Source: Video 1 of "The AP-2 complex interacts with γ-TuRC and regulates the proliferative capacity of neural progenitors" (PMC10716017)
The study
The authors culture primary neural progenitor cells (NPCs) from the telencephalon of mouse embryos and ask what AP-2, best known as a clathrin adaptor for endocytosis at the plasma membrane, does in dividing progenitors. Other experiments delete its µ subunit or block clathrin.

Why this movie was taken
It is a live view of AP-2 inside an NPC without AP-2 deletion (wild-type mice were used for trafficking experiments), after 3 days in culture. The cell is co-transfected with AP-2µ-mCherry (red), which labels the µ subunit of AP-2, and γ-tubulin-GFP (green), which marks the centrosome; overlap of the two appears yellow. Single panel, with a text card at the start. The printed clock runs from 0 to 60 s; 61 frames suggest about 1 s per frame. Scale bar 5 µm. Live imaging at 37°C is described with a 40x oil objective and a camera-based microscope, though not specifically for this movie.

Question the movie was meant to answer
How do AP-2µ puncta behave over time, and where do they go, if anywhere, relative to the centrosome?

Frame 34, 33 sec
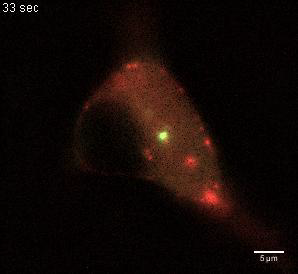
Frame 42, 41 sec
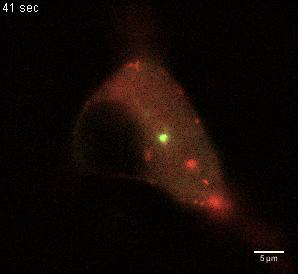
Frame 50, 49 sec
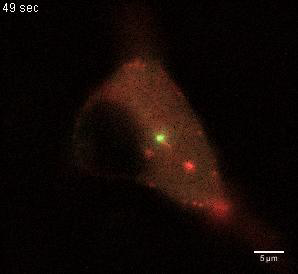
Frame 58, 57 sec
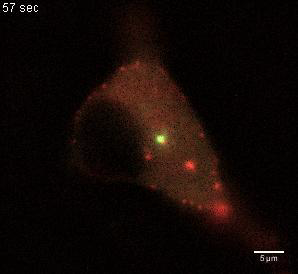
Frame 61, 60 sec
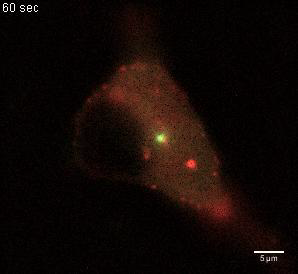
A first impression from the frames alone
An AP-2µ carrier shifts from slow creeping to a fast inward run and keeps its AP-2 signal until it stays beside the centrosome. Seen: a small punctum appears beside the process-base cluster at 33 s and creeps and pauses to about 10 µm from the focus by 41 s. A punctum or streak is then on the centrosome side of the larger body at 44 s, closer at 46 s, touching the focus at 48-49 s, and a shoulder remains to 60 s. If it is one object, it covers roughly 6 µm in 3 s after about 7 s of slow movement. Known: AP-2 normally leaves a clathrin vesicle within seconds of scission, and reported axonal AP-2µ puncta move more slowly (0.4-0.5 µm/s, cited in the notes). Inference: a minus-end motor, probably dynein, engages an organelle that retains or re-recruits AP-2, so AP-2 may act as a transport adaptor here. Overexpressed tagged µ subunit could also simply decorate an endosome.

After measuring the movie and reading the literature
AP-2 spot creeps, then sprints to centrosome
In one event in one mouse neural progenitor cell, a spot carrying the endocytic adaptor AP-2 crept for about eight seconds, sprinted nearly 6 micrometres inward in three seconds while keeping most of its signal, and stopped beside the centrosome; what drove it was not tested.

AP-2 helps build clathrin-coated pits and usually leaves soon after the vesicle does (established knowledge). The source paper argues that in neural progenitors it also travels to the centrosome. The tests that would establish a cause come first because none can be run here: no dynein block, microtubule or organelle marker, depth, or count against random targets. This is 1 event in 1 cell, and the other movie has no AP-2.

The motion itself is there. A red spot appears by the process base at 33 s, 12.2 µm from the gamma-tubulin focus, and moves at 0-0.5 µm/s until 41 s. It then covers about 5.8 µm in three seconds (1.9 µm/s), pauses, steps 2 µm more and slows about 1 µm from the focus. Over the run it heads within 2.2° of the centrosome. It is hidden by a larger body at 43 s, and the tracker split it there. Yet a streak at 42 s points at the body, the old site empties at once, the strip ahead had been empty for 26 frames, and flux is nearly the same before and after. One test fails to help: the body's brightness rises as the spot passes, but changes as much at other times. I put one object at 0.9.

A red shoulder beside the focus then exceeds its earlier maximum in 11 of 13 frames, failing at frames 55 and 57; nearby background shifted by a similar amount in the other direction. A stop nearby is likely; docking is untested.

Motor transport is the natural inference. Dynein-dynactin averages 1.2 µm/s in HeLa cells, so this run is fast but of the right order. The contrast with axonal AP-2 at 0.4-0.5 µm/s shrinks, because that study averaged over all frames and this spot averages 0.75 µm/s. Axonal AP-2 moves with LC3 and binds p150Glued, so retention on retrograde carriers is known. Nothing shows that AP-2 recruits the motor; an overexpressed subunit marking an endosome would look the same. The spot's green is no more than bleed-through would give, so gamma-tubulin cargo is unsupported.

The paper reports the general phenomenon: 42% of moving puncta, a minority, go to the centrosome. Its kymograph appears to show near 2 µm/s going outward, so speed is not specific to arrival. Figs 2, S2 and S3 add no AP-2 dynamics. What remains new is a description of one creep, run and stop. The result is real and ordinary; LC3 or Rab markers, dynein inhibition and random-target counts would decide the rest.

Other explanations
1. Two objects: the first spot fuses with, or is lost beside, the larger body and another leaves. For: 43 s hidden, 2D movie, body-flux test undecided. Against: streak on the path, matched flux, strip empty for 26 frames, old site empties at once. About 0.1.
2. Passive label: overexpressed AP-2µ-mCherry marks a moving endosome, amphisome or aggregate without acting in transport. For: transfected plasmid, bright static bodies, diffuse pool. Against: only that internally tagged AP-2µ is stated to be functional in a related study. Cannot be separated here; about 0.5, overlapping the main reading.
3. Passing above or below the centrosome. For: no z data; rest point about 1 µm off centre; shoulder fails at frames 55 and 57; ring background shifts too. Against: excess in 11 of 13 frames. Stopping nearby about 0.7; attachment untested.
4. Bleed-through: the spot's green/red ratio is mostly 0.1-0.3 (0.38 beside the focus), like the static bodies and edge spots (0.17-0.29). So its green is probably shared bleed-through. It does not create the red spot. Rejected as a cause of the run.
5. Drift or cell motion: rejected; centrosome and body barely move.
6. Clathrin-coated vesicle that kept its coat: not excluded. AP-2 usually leaves soon after scission (established knowledge); no clathrin marker.

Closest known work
Nearest: PMC10716017 (source, passages opened), same cells and probes, AP-2µ puncta to the centrosome. Left as new: only the description of one creep-run-pause-stop event with retained label.
PMC5385568 (passages opened): AP-2µ-mRFP in axons, both directions with retrograde preference, 0.4-0.5 µm/s mean, co-moves with LC3, binds p150Glued; AP-2 loss slows LC3 carriers. Differs: neurons, averaged speed.
PMC11101406 (passages opened): AP-2β-p150Glued on Lamp-1 organelles; rapamycin speeds centripetal Lamp-1 runs longer than 6 µm. Differs: runs track Lamp-1; the axonal AP-2β/p150 objects were largely immobile.
PMC13016606 (passages opened): endogenous dynein-dynactin about 1.2 µm/s, HeLa; no AP-2.
PMC12663461 (passages opened): PCM1 on Notch-ligand endosomes in zebrafish radial glia; no AP-2.
PMC8394768 (abstract only): slow and fast endosome motion.

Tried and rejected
First flux script failed on a coding error, rerun in a check. Automatic linking broke the carrier into three fragments; its start at 33 s and the joins are by hand. An apparent 2.2 µm/s step at the upper cell edge was judged a mislink between neighbouring membrane spots and not counted; a spot 5.3 µm above the centrosome flickers in frames 39-45 without net approach. Body-flux transit test: does not decide, the body changes as much at other times. Shoulder against every other ring angle: only 30-45° rose by more than 2 sd, but other angles fell as much. Green cargo: no excess over bleed-through. Direction against chance: cannot be tested with one run. V2: no AP-2. Literature searches found no report of this gait change; they cover open titles and abstracts only.

